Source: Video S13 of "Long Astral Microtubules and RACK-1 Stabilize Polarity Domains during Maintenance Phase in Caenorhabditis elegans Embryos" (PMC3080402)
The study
The authors deplete different proteins by feeding RNAi in C. elegans, film living one-cell embryos by spinning disk confocal microscopy, and compare their microtubules and the cortical distribution of PAR polarity proteins with those in untreated embryos.

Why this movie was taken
It shows an embryo depleted of ZEN-4 by RNAi. ZEN-4 is a kinesin and a centralspindlin component that had been implicated in polarization of other cell types, so the authors tested it here. The embryo expresses GFP-PAR-2 (green, a posterior cortical polarity protein), mCherry-PAR-6 (red, an anterior cortical polarity protein) and GFP-TBB-2 (green, tubulin, labels microtubules). PAR-2 and microtubules therefore share the green colour. Single panel, one mid-focal plane, anterior to the left and posterior to the right. Frames are 20 s apart, played at 7 frames per second. There is no printed clock or scale bar in the frames seen.

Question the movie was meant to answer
In an embryo depleted of ZEN-4, how are PAR-6, PAR-2 and microtubules distributed over time, and does the division proceed as usual?

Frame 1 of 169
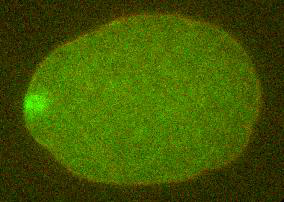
This fertilized one-cell *C. elegans* embryo is probably still finishing the oocyte's meiosis and has not yet polarized. A compact GFP signal sits against the anterior cortex, where the female meiotic spindle normally lies, so it is most likely spindle tubulin. Because PAR-2 carries the same tag and can load transiently near the meiotic spindle, some of the signal could be PAR-2. PAR-6 forms a faint rim around essentially the whole cell, including the posterior, and no PAR-2 cap or sperm aster is visible there. The rest of the GFP is diffuse through the cytoplasm, consistent with unassembled tubulin and PAR-2 that has not bound the cortex.

In normal embryos, once meiosis ends, the sperm-derived centrosomes mature near the future posterior cortex. They locally weaken actomyosin contractility, and cortical flow carries PAR-6 and its partners forward while PAR-2 loads behind them. The two groups then exclude each other, and the polarized cortex shifts the mitotic spindle posteriorly for an unequal division.

ZEN-4 and the RhoGAP CYK-4 form centralspindlin, which bundles central spindle microtubules and is needed to complete cytokinesis. The experiment asks whether losing ZEN-4 also disturbs PAR polarity, or only the later steps of division.

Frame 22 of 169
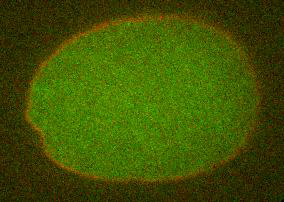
The oocyte appears to be finishing a meiotic division, most likely meiosis II because no new spindle follows within this roughly 7-minute interval. The anterior GFP structure first compacts against the cortex, then dims, and resolves into one small spot at the cortex and one deeper inside before fading away. That sequence fits a spindle shortening, separating chromosomes in anaphase and disassembling, which strengthens the earlier reading that most of this signal was tubulin rather than PAR-2. Losing ZEN-4 could impair polar body extrusion, but the frames cannot show whether one was expelled.

Meanwhile PAR-6 gradually builds up on the cortex, forming a clearer rim around the cell. The rim looks weaker at the posterior end but is still present there, without a sharp boundary. In normal embryos, anterior PARs also load broadly before symmetry breaking. With no PAR-2 cap or sperm aster visible, polarity has probably not yet been established, so ZEN-4's role in it remains untested.

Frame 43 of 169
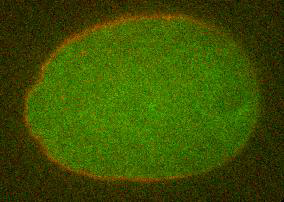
The embryo is now breaking symmetry: PAR-6 is being lost from the posterior cortex near a newly active sperm centrosome. A compact GFP focus appears just inside the posterior cortex early in this interval, about a minute and a half in, and brightens for another minute; it is most likely microtubules nucleated by the maturing centrosomes. It then becomes a dimmer, short streak beside a round area that excludes GFP, probably the male pronucleus. The streak could be centrosomes separating or microtubules along the nuclear surface; drift out of the focal plane may explain the dimming.

PAR-6 starts to fade around the posterior end within about a minute of the focus being brightest, and the posterior rim loses nearly half its signal while the anterior and lateral cortex keeps or gains PAR-6. That order fits a local cue from the centrosomes. The anterior surface also gains a second indentation, suggesting contractile activity there, as expected if actomyosin flow carries PAR-6 forward, although flow itself is not resolved. No distinct PAR-2 cap is visible yet, perhaps because it is still too faint above cytoplasmic GFP. ZEN-4 depletion has therefore not blocked the first step of polarization, assuming the knockdown is effective.

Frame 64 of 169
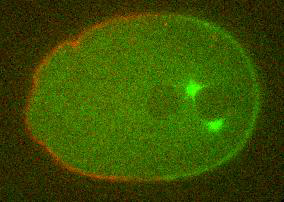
The embryo has now built two complementary PAR domains, so polarity establishment proceeds despite ZEN-4 depletion. PAR-2 first appears faintly on the posterior cortex, on the flank nearest the centrosomes, then reaches the other flank about a minute or two later, strengthens and spreads forward. PAR-6 is confined to roughly the anterior 60% of the embryo, with little overlap where they meet. This smooth, complementary GFP rim is most likely PAR-2 rather than cortical microtubules. The anterior cortex also ruffles and indents more deeply, consistent with actomyosin contractility being concentrated there as cortical flow sweeps PAR-6 forward.

Two separate asters now flank the male pronucleus and brighten strongly, indicating that the maturing centrosomes nucleate more microtubules. The male pronucleus edges away from the posterior cortex. The female pronucleus, visible as a GFP-excluding disc, moves slowly at first and then covers much more distance in the final minute, nearly reaching the anterior aster. In normal embryos, dynein carries it along aster microtubules, so that transport probably still works here.

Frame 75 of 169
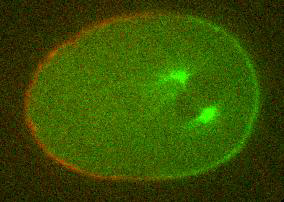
The two pronuclei meet in the posterior half, and the joined complex then starts to centre and rotate, so ZEN-4 depletion has not blocked these microtubule-dependent movements. The female pronucleus reaches the male within the first minute or so, and the two asters settle on opposite sides of the junction, nearly perpendicular to the long axis. After a brief pause, one aster advances anteriorly while its partner barely moves, swinging the centrosome axis by roughly a third of a right angle. In normal embryos, dynein pulling on aster microtubules drives this turn and brings the spindle onto the anterior–posterior axis.

The asters also enlarge, probably as the centrosomes recruit more microtubule-nucleating material before mitosis.

PAR-6 and PAR-2 keep their border, at about 60% of embryo length, while the anterior indentations flatten, leaving one shallow notch. This fits a shift from flow-driven establishment to maintenance by mutual exclusion, with cortical contractility relaxing. Polarity is thus holding; centralspindlin's cytokinetic role is still untested.

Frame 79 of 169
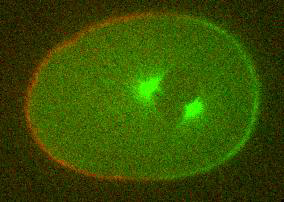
The joined pronuclei are moving toward the cell centre and turning as one unit, which extends the evidence that microtubule-based positioning works despite ZEN-4 depletion. Both asters now advance anteriorly, with little change in their separation, carrying the GFP-excluding nuclear region between them by about a tenth of the embryo's length. The complex is still somewhat posterior of centre. Its centrosome axis swings from roughly 50° to 25° off the long axis, with most of the turn in the last 40 s. In normal embryos, dynein pulling on microtubules from the cytoplasm and cortex centres and rotates the complex.

The anterior aster thickens and sends out more visible rays, and microtubules from both asters skirt the dark nuclear region. Tubulin has not invaded it, so the nuclear envelopes are probably still largely intact and no spindle has formed.

PAR-6 and PAR-2 hold their domains as the anterior cortex smooths further, consistent with polarity maintenance.

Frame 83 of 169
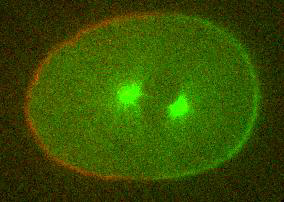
The joined pronuclei have nearly centred, and their centrosome axis is close to lining up with the anterior–posterior axis, the orientation the spindle will need for a polarized division. The complex advances another 7% or so of the embryo's length, in a first step, a near-pause and a final step, and now sits only slightly posterior of the middle. The axis barely turns at first, then swings from about 25° to 15° off the long axis, mostly in the last 40 s. This uneven progress probably reflects a shifting balance of dynein pulling on the two asters.

The asters stay bright and almost equally spaced, flanking GFP-poor pronuclei that lie side by side across the axis. A faint strand reaches from the anterior aster into the junction between them. It could be microtubules running between the pronuclei or early entry as the envelopes weaken, but no spindle has formed.

PAR-6 and PAR-2 keep their domains, so polarity maintenance continues despite ZEN-4 depletion.

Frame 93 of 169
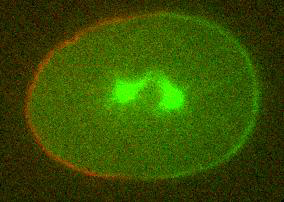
The zygote is entering mitosis: the pronuclear envelopes are probably breaking down, and the asters are starting to build a spindle. For roughly the first two minutes, both asters still flank a GFP-poor nuclear region. Its dark area then shrinks and fills with haze, and in the last minute microtubules from both poles extend inward and nearly join in an arch along one side. Tubulin is now entering space it was excluded from. The remaining dark pocket could be a pronucleus not yet fully permeable or chromosomes that microtubules have not yet captured.

The poles brighten and enlarge while drawing about a tenth closer late in the interval, consistent with the nuclei no longer holding them apart. Their axis settles within about 10° of the long axis, near mid-embryo, so centring and alignment are essentially complete.

PAR-6 and PAR-2 stay complementary, but their border is not fixed: it creeps anteriorly by a few percent of embryo length while the PAR-2 rim dims slightly. That could reflect a slow rebalancing of the opposed PAR activities at mitotic entry, when contractility is low. ZEN-4 depletion thus spares polarity through mitotic entry; its central spindle role comes only at anaphase.

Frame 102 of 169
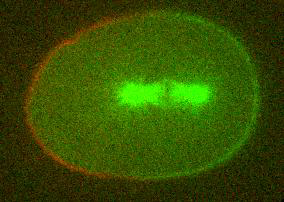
The embryo has assembled a bipolar spindle that has probably reached metaphase, and the spindle is shifting posteriorly, so ZEN-4 depletion spares both steps. Within the first minute, microtubules also extend along the other side of the dark pocket and enclose it. They then fill it from both poles until only a narrow GFP-poor band remains across the middle, most likely chromosomes aligned on a metaphase plate. The pocket was therefore probably residual nuclear space.

The spindle lengthens by a fifth to a third as the posterior pole moves steadily backward. The anterior pole barely moves until the last minute, then follows, leaving the spindle centre at nearly 60% of embryo length from the anterior end. The remaining tilt also disappears. In normal embryos, PAR polarity strengthens posterior cortical pulling by GPR-1/2, LIN-5 and dynein. This shift suggests the PAR domains still direct force generation. The domains stay opposed, although their border drifts a few percent further forward, to just past mid-embryo. Anaphase, when centralspindlin acts, is not yet evident.

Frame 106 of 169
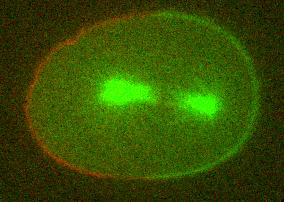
The spindle has entered anaphase, probably in the last 20–40 s. It keeps a narrow metaphase-like gap for about the first 40 s while its anterior pole slips back forward, tilts, then splits into two half-spindles as the poles separate abruptly. End to end it lengthens by about 30%, most of it in the final 20 s, when the poles part by roughly a tenth of the embryo's length.

The posterior pole swings to one side and then across to the other, while the anterior pole shifts less. This rocking matches normal anaphase oscillations, driven by cortical dynein pulling more strongly at the posterior, although 20-s sampling cannot resolve their rhythm.

Little tubulin bridges the widened gap, whereas in the untreated embryo of the same strain a spindle of this length is still joined by a bright, continuous band. In other work, breaking the link between centralspindlin and its bundling partner SPD-1 ruptures the central spindle in mid-anaphase under cortical pulling (PMC4557309), and the sudden split fits that. Chromosomes are unlabelled, so their separation is inferred.

PAR-6 and PAR-2 hold their border, and no cleavage furrow is visible.

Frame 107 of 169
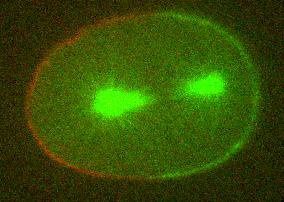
The spindle is continuing anaphase B, and its two ends are rocking in opposite directions. The posterior pole crosses the long axis, sweeping sideways by nearly a tenth of the embryo's length in 20 s, while the anterior pole shifts about half as far the other way, so the spindle tilt reverses. This again fits cortical dynein pulling harder at the posterior, where PAR-2 still marks the cortex opposite PAR-6.

The poles separate by roughly another tenth, less than in the preceding 20 s, so elongation is a little slower but still fast. Each half-spindle tapers toward the widening gap, where only faint tubulin haze remains and no continuous bundle is visible. An untreated spindle this long keeps a thick band across its middle, which adds to the case for a weak midzone after ZEN-4 depletion. The halves still point roughly toward each other, so some mechanical link may persist.

The PAR border starts to move back posteriorly, by about 3–6% of embryo length in this step, and PAR-2 brightens beside it. The untreated embryo makes a similar shift at anaphase, so this is probably renewed cortical flow rather than a polarity defect. No cleavage furrow has formed, so cytokinesis is still untested.

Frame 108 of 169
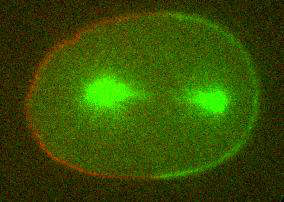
The spindle is still in anaphase, and its poles rock back the other way while the two halves draw further apart. The posterior pole recrosses the long axis by about 7% of embryo length, and the anterior pole moves roughly half as far in the opposite direction, so the tilt reverses again. This repeated, larger posterior swing fits cortical dynein pulling alternately from either side.

The poles separate by about another tenth, almost as much as in the preceding 20 s, so fast elongation has not yet ended. The tubulin-poor gap widens further, and the inner ends of both half-spindles thin and retreat with the poles; some microtubules there may also be shortening. Only faint wisps reach inward, with no continuous midzone bundle, which strengthens the case for a ZEN-4 defect. The wisps still point toward each other, so a weak or out-of-focus connection remains possible.

PAR-6 and PAR-2 keep opposite domains, and no cleavage furrow has formed.

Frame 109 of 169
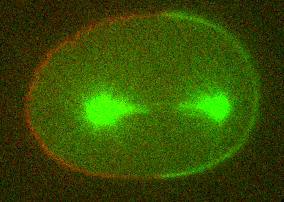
The two half-spindles are still separating in late anaphase, but their poles no longer rock in opposition. Both shift toward the same side, the anterior pole by about 8% of embryo length and the posterior by only about 3%, which brings the axis back close to anterior–posterior. Until now the posterior pole swung more. This may mean posterior oscillations are dying down, or that the halves move more independently because little couples them; one 20-s step cannot distinguish these.

The poles part by only a few percent, so elongation is now slowing sharply. Each half-spindle carries a brighter, better-defined inward tail, so part of the previous thinning was probably a focus effect rather than microtubule loss. A very faint tubulin thread now links the two tails. It carries less than half the signal that an untreated midzone has at this pole separation, so some antiparallel microtubules remain but are poorly bundled, as expected after ZEN-4 depletion.

The posterior aster stays smaller than the anterior one, as in normal asymmetric division. PAR-6 and PAR-2 stay opposed, and no furrow has formed.

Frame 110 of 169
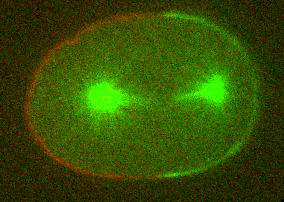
Anaphase elongation has essentially stopped, while both poles still move sideways. The poles stay about the same distance apart but shift together toward one side, the posterior pole by about 7% of embryo length and the anterior by about 5%. The posterior pole again moves further, so the suggestion that its oscillations were dying down now looks weak; dynein pulling probably still dominates there.

The anterior half-spindle's inward tail dims, while the posterior one remains distinct. Microtubules may be disassembling, or the tail may have tilted out of focus. Only faint tubulin lies in the gap, consistent with a midzone defect after ZEN-4 depletion.

A small notch in the PAR-6-covered cortex, well anterior of the midzone and of the PAR border, looks sharper in this frame. It has sat at the same place since polarity was established, so it is a lasting fold of the anterior cortex rather than a cleavage furrow; a slight deepening could reflect renewed actomyosin contractility, as in normal embryos around cytokinesis onset. PAR-6 and PAR-2 otherwise hold their domains.

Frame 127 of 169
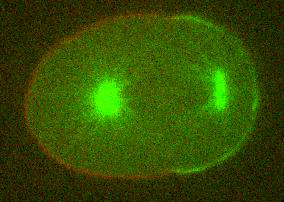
The embryo is leaving mitosis without dividing. Cytokinesis does start: about a minute into this interval a shallow indentation forms on both flanks, at the PAR border and between the asters. Over the next four minutes or so it deepens to only about 1% of the embryo's length and never becomes an ingressing furrow. In the untreated embryo the furrow starts soon after the spindle reaches full length and crosses the cell. With hardly any midzone bundle, this points to cytokinesis failing after ZEN-4 depletion, though a delay is still possible. The anterior notch meanwhile relaxes.

The inward tails and a faint thread between them persist for about a minute and a half, the anterior tail sharpening again, so its earlier dimming was probably a focus effect. Both tails then largely vanish as spindle microtubules disassemble. The poles barely separate further and their rocking subsides. GFP-poor areas on the inner faces of the asters may be reforming nuclei.

The posterior aster progressively flattens into a plate across the long axis, while the anterior one stays rounder. In normal telophase, stronger posterior cortical pulling stretches that centrosome similarly, and the untreated embryo shows the same, so polarized forces probably persist.

PAR-6 and PAR-2 remain complementary, but their border shifts posteriorly by a further 3–4% of embryo length. Cortical PAR-6 has weakened since metaphase while cytoplasmic mCherry has hardly changed, so bleaching is not the main cause; the untreated embryo loses cortical PAR-6 at this stage too.

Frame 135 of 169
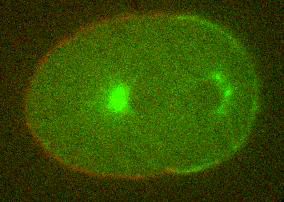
The undivided embryo is dismantling its mitotic centrosomes, and the two ends do so differently. The posterior plate stays intact for over a minute, then breaks into roughly three tubulin foci that dim and bend into an arc around a round, GFP-poor area, most likely the reformed posterior nucleus. The anterior aster remains one compact mass but loses its rays and shrinks, mostly in the second half of the interval, while drifting inward by about 4–5% of embryo length.

In normal mitotic exit, microtubule pulling deforms and fractures centrosomal material once its scaffold weakens (PMC7147112). The untreated embryo of this strain also splits its posterior plate into patches while the anterior aster stays whole, so this asymmetry looks normal and suggests polarity still biases those forces. Some foci could instead be daughter centrosomes separating around the nucleus for the next cycle.

The PAR border edges only a percent or two further back. A shallow indentation persists beside it, clearest on one flank, but does not ingress. With nuclei apparently reforming in one cytoplasm, cytokinesis failure now looks likelier than delay, as expected without ZEN-4.

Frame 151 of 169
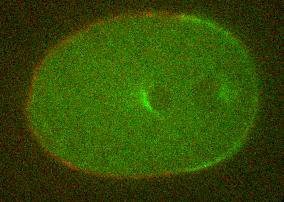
The undivided embryo has returned to an interphase-like state with two nuclei in one cytoplasm, making cytokinesis failure the best reading. The last shallow indentation at the PAR border flattens within about the first minute, so the abortive furrow has regressed. A sharp GFP-excluding disc, most likely the reformed anterior nucleus, becomes clear beside the anterior aster within the first two to three minutes. Over more than five minutes, the aster shrinks steadily to a thin arc hugging this nucleus and moves posteriorly by about 12% of embryo length. The posterior nucleus moves little, so the two nuclei draw closer with no furrow between them. Dynein pulling on the centrosome probably helps to centre this pair.

The posterior foci gather into one short bar within about three minutes, then fade to a faint patch. The earlier breakup was therefore not lasting fragmentation, at least as seen in this plane. Dimming at both ends fits centrosomes shedding nucleating material, while the anterior arc could be daughter centrosomes separating along the nucleus.

PAR-6 and PAR-2 still occupy opposite domains, but PAR-2 retreats until the border lies almost 70% of the way back about three minutes in, then starts to recover. Polarity outlasts failed division, as expected if ZEN-4 acts mainly in cytokinesis.

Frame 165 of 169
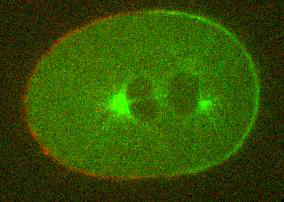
The undivided embryo is entering a second mitotic cycle: its centrosomes are maturing again within one shared cytoplasm. The anterior arc fades and splits into weaker patches over about three minutes, and a compact tubulin focus shows for about a minute beside the posterior nucleus, which fits daughter centrosomes separating. The focal plane then changes between two frames, since the PAR-2 rim sharpens abruptly around the cell. Strong asters come into view at that moment, so they may have been growing out of focus. The anterior aster still brightens and spreads afterwards, which is real maturation, and it is much larger than the posterior one. In normal two-cell embryos AB enters mitosis before P1, partly because PLK-1 is enriched anteriorly, so polarity may similarly bias these centrosomes.

In the new plane two GFP-excluding discs sit beside the anterior aster. They could be fragments or lobes of one nucleus, parental genomes that did not merge, or in part a product of failed polar body extrusion. The nuclei and asters move anteriorly, toward the cell centre, the anterior aster by roughly 10% of embryo length, probably by dynein pulling. Faint GFP between the nuclei could be additional centrosomes, which would favour a multipolar spindle.

PAR-2 and PAR-6 remain opposed without a furrow, and the border moves forward again, further along one side than the other.

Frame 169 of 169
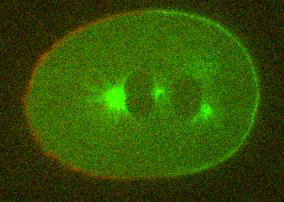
The undivided embryo is heading into a second mitosis with what looks like two centrosome pairs, so the centrosome cycle has continued despite failed cytokinesis. The faint tubulin between the nuclei resolves into a compact aster opposite the large anterior one. A further aster appears briefly beside the posterior nucleus, across from the established posterior aster. The weaker asters brighten and dim between frames, probably by crossing the focal plane, so four centrosomes is the likeliest count, though all four are never sharp together. Two bipolar spindles or one multipolar spindle could follow.

The two anterior discs now look more like one lobed nuclear region. They may be closely pressed nuclei or lobes of one nucleus. Tubulin remains excluded from both nuclear areas, so the envelopes are probably largely intact and no spindle has formed.

PAR-6 and PAR-2 still hold opposite domains with no furrow. If knockdown was effective, ZEN-4 appears dispensable for establishing and maintaining PAR polarity here, but needed for cytokinesis.

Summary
A single fertilization-marked pole organizes this zygote: the sperm centrosomes cue the cortex, opposed PAR domains form, and these bias the forces on the spindle. From 0 to about 7 min the oocyte probably completed meiosis at the anterior while PAR-6 loaded around the cortex. A posterior microtubule focus appeared at about 8.5 min and PAR-6 began to clear there within about two minutes; by 21 min PAR-2 occupied the complementary posterior cortex. The pronuclei met at about 22 min, then centred and rotated, probably through dynein. Nuclear envelopes probably broke down around 30 min. The spindle then shifted posteriorly and entered anaphase at about 35 min, when it split abruptly into rocking halves joined by no more than a faint tubulin thread. A shallow indentation formed at the PAR border from about 38 min but never ingressed, and flattened by about 46 min. By 42 min the posterior centrosome had flattened, and by about 47 min two nuclei had reformed in one cytoplasm. Centrosomes matured again by 54–56 min, probably as two pairs, while PAR-2 and PAR-6 remained opposed.

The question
PAR-6 becomes anterior and PAR-2 posterior (frames 43–64). They stay complementary through mitosis and failed division (frames 79–169), although their border moves: forward to about 52% of embryo length by metaphase, back from anaphase to almost 70% by frames 141–146, then forward again. Microtubules form asters, position the pronuclei and build a bipolar, posteriorly shifted spindle (frames 64–102). Division then departs from normal. The spindle splits within 20 s with little tubulin left between its halves (frames 106–110), where the untreated embryo in the paper's control movie keeps a thick midzone band until the spindle is nearly fully elongated. Nuclei reform without cytokinesis (frames 127–169), where the control completes a furrow. For this embryo the movie answers clearly on PAR domains and division outcome. It answers only partly on ZEN-4's role in polarity: the midzone and cytokinesis failures indicate functional depletion, but residual protein could have supported earlier polarization. One embryo per condition cannot exclude subtle delays.

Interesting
1. The cleavage furrow was only a shallow indentation, about 1% of embryo length deep. In other work, embryos lacking centralspindlin function still form furrows, through a parallel NOP-1 pathway (PMC9799973), and *cyk-4* mutant furrows ingress partially and then regress (PMC5627578). This embryo also lacked the deep pseudocleavage folds that the control shows during polarization. Generally weak contractility, mounting or focal plane could explain both. Confidence is moderate. Filming myosin and membrane in full volumes, with NOP-1 and CYK-4 also tested, would separate these.

2. The PAR border cycled with the cell cycle, by more than 10% of embryo length. The control border also moves back at anaphase, so at least that step is not specific to ZEN-4 loss; focus drift may exaggerate the later part. Cell-cycle-linked cortical flow or changing PAR kinase balance could cause it. I am fairly sure of the shift, less of its cause. Tracking cortical myosin flow and repeating with myosin inhibition would help.

3. The anterior centrosome looked much larger in the second cycle despite shared cytoplasm (frames 161–169). PAR-dependent PLK-1 enrichment might bias maturation without a membrane barrier; inherited centrosome differences or focus could also contribute, since the asters came into view with an abrupt focus change. Confidence is moderate to low. Volumetric imaging of PLK-1 and SPD-5, with *par-3* or *par-6* also depleted, would separate these.

